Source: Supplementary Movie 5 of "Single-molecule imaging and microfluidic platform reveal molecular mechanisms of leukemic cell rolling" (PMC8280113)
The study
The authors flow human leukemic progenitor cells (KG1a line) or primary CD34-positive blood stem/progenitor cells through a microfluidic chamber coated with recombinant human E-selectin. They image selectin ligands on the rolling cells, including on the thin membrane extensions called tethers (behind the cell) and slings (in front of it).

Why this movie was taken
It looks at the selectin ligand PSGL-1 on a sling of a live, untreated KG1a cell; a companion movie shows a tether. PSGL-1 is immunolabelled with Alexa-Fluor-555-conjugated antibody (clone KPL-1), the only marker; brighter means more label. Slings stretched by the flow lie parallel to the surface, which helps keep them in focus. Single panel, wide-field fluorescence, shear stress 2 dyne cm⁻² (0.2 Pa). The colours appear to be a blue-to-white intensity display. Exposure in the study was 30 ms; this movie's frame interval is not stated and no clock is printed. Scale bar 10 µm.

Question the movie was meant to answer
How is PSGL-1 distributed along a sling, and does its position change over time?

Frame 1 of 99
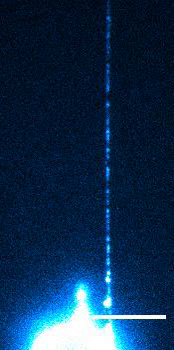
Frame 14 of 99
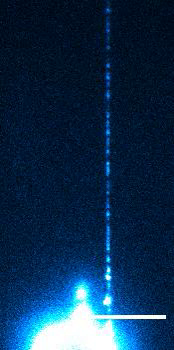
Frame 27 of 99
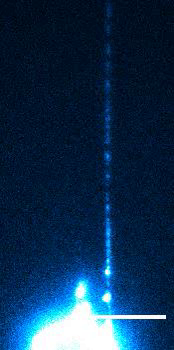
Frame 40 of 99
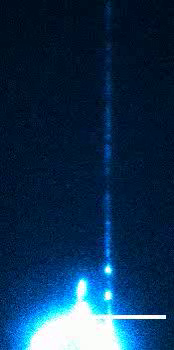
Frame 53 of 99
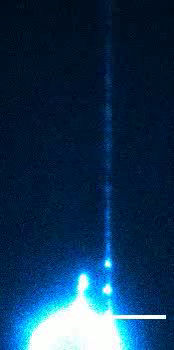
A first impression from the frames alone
The inner sling gains length over the whole movie, apparently most near the cell. Seen: besides the reversible lengthening and shortening, inner intervals grow and do not return. Read by eye from the contact sheets, the spacing of the two clusters goes from about 3.2 to 3.7-3.8 µm, the outer cluster to the front of the mid-sling stretch from about 10 to 11 µm, and the outer cluster to the first lasting gap from about 16 to 18 µm. Proportional gain seems largest nearest the cell and smallest farther out. Inference: a strand pulled by fluid drag along its length carries most tension at the cell end, so this profile fits drag stretching or membrane fed from the cell. A strand simply pulled at a far anchor should extend more evenly. The out-of-phase episode in frames 27-40 (inner part lengthens, outer part slips back) also argues against one uniform tension. The profile might therefore reveal the state of the hidden far end and separate irreversible membrane supply from elastic strain.

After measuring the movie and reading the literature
A cell's sling lengthens mainly at its base
On the one sling that could be measured, marks along the membrane strand in front of a leukemic cell spread apart for good only near the cell, while a brief stretch farther out came back.

What limits this result comes first: it rests on one sling of one cell, the only PSGL-1 sling movie. The experiments that would settle the cause (a membrane dye, the far end in view, a shear step) cannot be run on these data.

A sling is a thin membrane strand that a rolling cell carries ahead of it. PSGL-1 dots and gaps serve as marks along it. In the kymograph two bright clusters and several gaps can be followed through all 99 frames. Between the first and the last sharp frames the clusters separate from 3.21 to 3.90 µm, and the outer cluster to the first lasting gap grows from 16.0 to 17.8 µm. The next 14 µm ends only 1-2% longer. So the first reader's lengthening is real and is near the cell. A smooth gradient inside the base is not shown: dots there reshuffle and small intervals rise and fall.

Two behaviours separate in time. Around frames 16-21 the strand inside and outside the base is 6% longer. Later the outer part relaxes to about +2% and the inner part does not. The relaxation is partly seen in blurred frames; the end state is in focus. Tilt would need almost 9 µm of height over a strand that is equally sharp along its length.

Why does the base grow? Stretching a fixed membrane should dilute its label. It did not: base label rose 18-26% in total and 2-10% per length over 12 background and exclusion settings, and rose at a fixed image position while outer positions faded. This favours labelled membrane entering from the cell, but it is not proof. Label summed over the visible strand is almost constant (-3%), so redistribution, or clusters lagging behind a sliding strand, remain open. A simple drag gradient fits less well, because the early extension was uniform. The state of the hidden far end cannot be read.

The one other trackable movie, an anchored tether, shifted uniformly without gain at its base: 0 of 1, in a different structure. An early tracker that showed outer compression had slipped and was discarded.

The source paper shows static sling profiles, sling lengths, retraction and diffusion, and an elongating tether (Figs 2, 3, 6, 7; Supp Figs 16, 30), but no strain along a sling. Membrane flow into tethers is established, as is fast extension followed by creep in parasite nanotubules under shear. What is left is a modest new case: where along one sling the lasting length appears.

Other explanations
1) Sliding or rearrangement at the base (about 0.25): the clusters lag behind an advected strand, and PSGL-1 diffuses or redistributes along it. For: base dots reshuffle, sub-intervals non-monotonic, cluster spacing jumps at frames 22-30 apart from the strand, total label constant. Against: several gaps beyond the base keep their order and nearly their spacing; at the published ~0.2 µm2/s and if frames are ~30 ms (unstated), diffusion is only ~1 µm over the movie.
2) Drag-graded stretch of fixed membrane (about 0.2). For: gain is nearest the cell. Against: early extension was uniform (+6/+6%); base label per length did not fall; steady flow should give a standing, not growing, gradient.
3) Tilt/focus (about 0.08). For: repeated defocus. Against: needs ~8.7 µm height over the base while frames 1-8 are equally sharp along it (FWHM 3.35-3.85 px); gain holds in refocused frames. For the cluster pair alone (about 2 µm height) it is less firmly excluded.
4) Feature mismatch (about 0.05): the blur at frames 45-53 is the risky stretch; waypoints were set by hand. The rest is unassigned.

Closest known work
Nearest: PMC8280113 (source, opened) - tether lengthens with total PSGL-1 nearly constant; here a sling with gain local to its base. The visible total here is also near constant, so a contradiction is not claimed. PMC8230032 (opened, passages) - review: membrane flows from cell into tether under force after viscoelastic extension; same mechanism, bulk measurements. PMC10032539 (opened, passages) - T. cruzi nanotubules: fast extension then creep under shear, total length only. PMC4928115 (opened, passages) - tether-to-sling conversion in side view, no strain map. PMC11580022 (abstract only) - speed of membrane tension propagation depends on cell type. Left as new: position-resolved length change on one sling.

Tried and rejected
Regularised elastic registration: inner +9.5%, outer -4.5%. Synthetic controls passed, but results varied with smoothing, tracks lagged visible gaps by roughly 5-14 px and template correlation was near 0 after the blur; the outer 'compression' was dropped. A uniform affine map with free ends gave r about 0.6 for the strand outside the clusters, with near-rigid motion (scale about 1.01 at frames 80-89): this fits the late strand moving as a block relative to the clusters and speaks against a smooth strain gradient. At frames 57-66 its scale was about 0.97. Free ridge tracker jumped between features (a check failed, 23). The final tracking uses hand-set waypoints with local refinement, not blind. I first wrote that label gain contrasts with the paper's tether; withdrawn because the summed label is nearly constant.

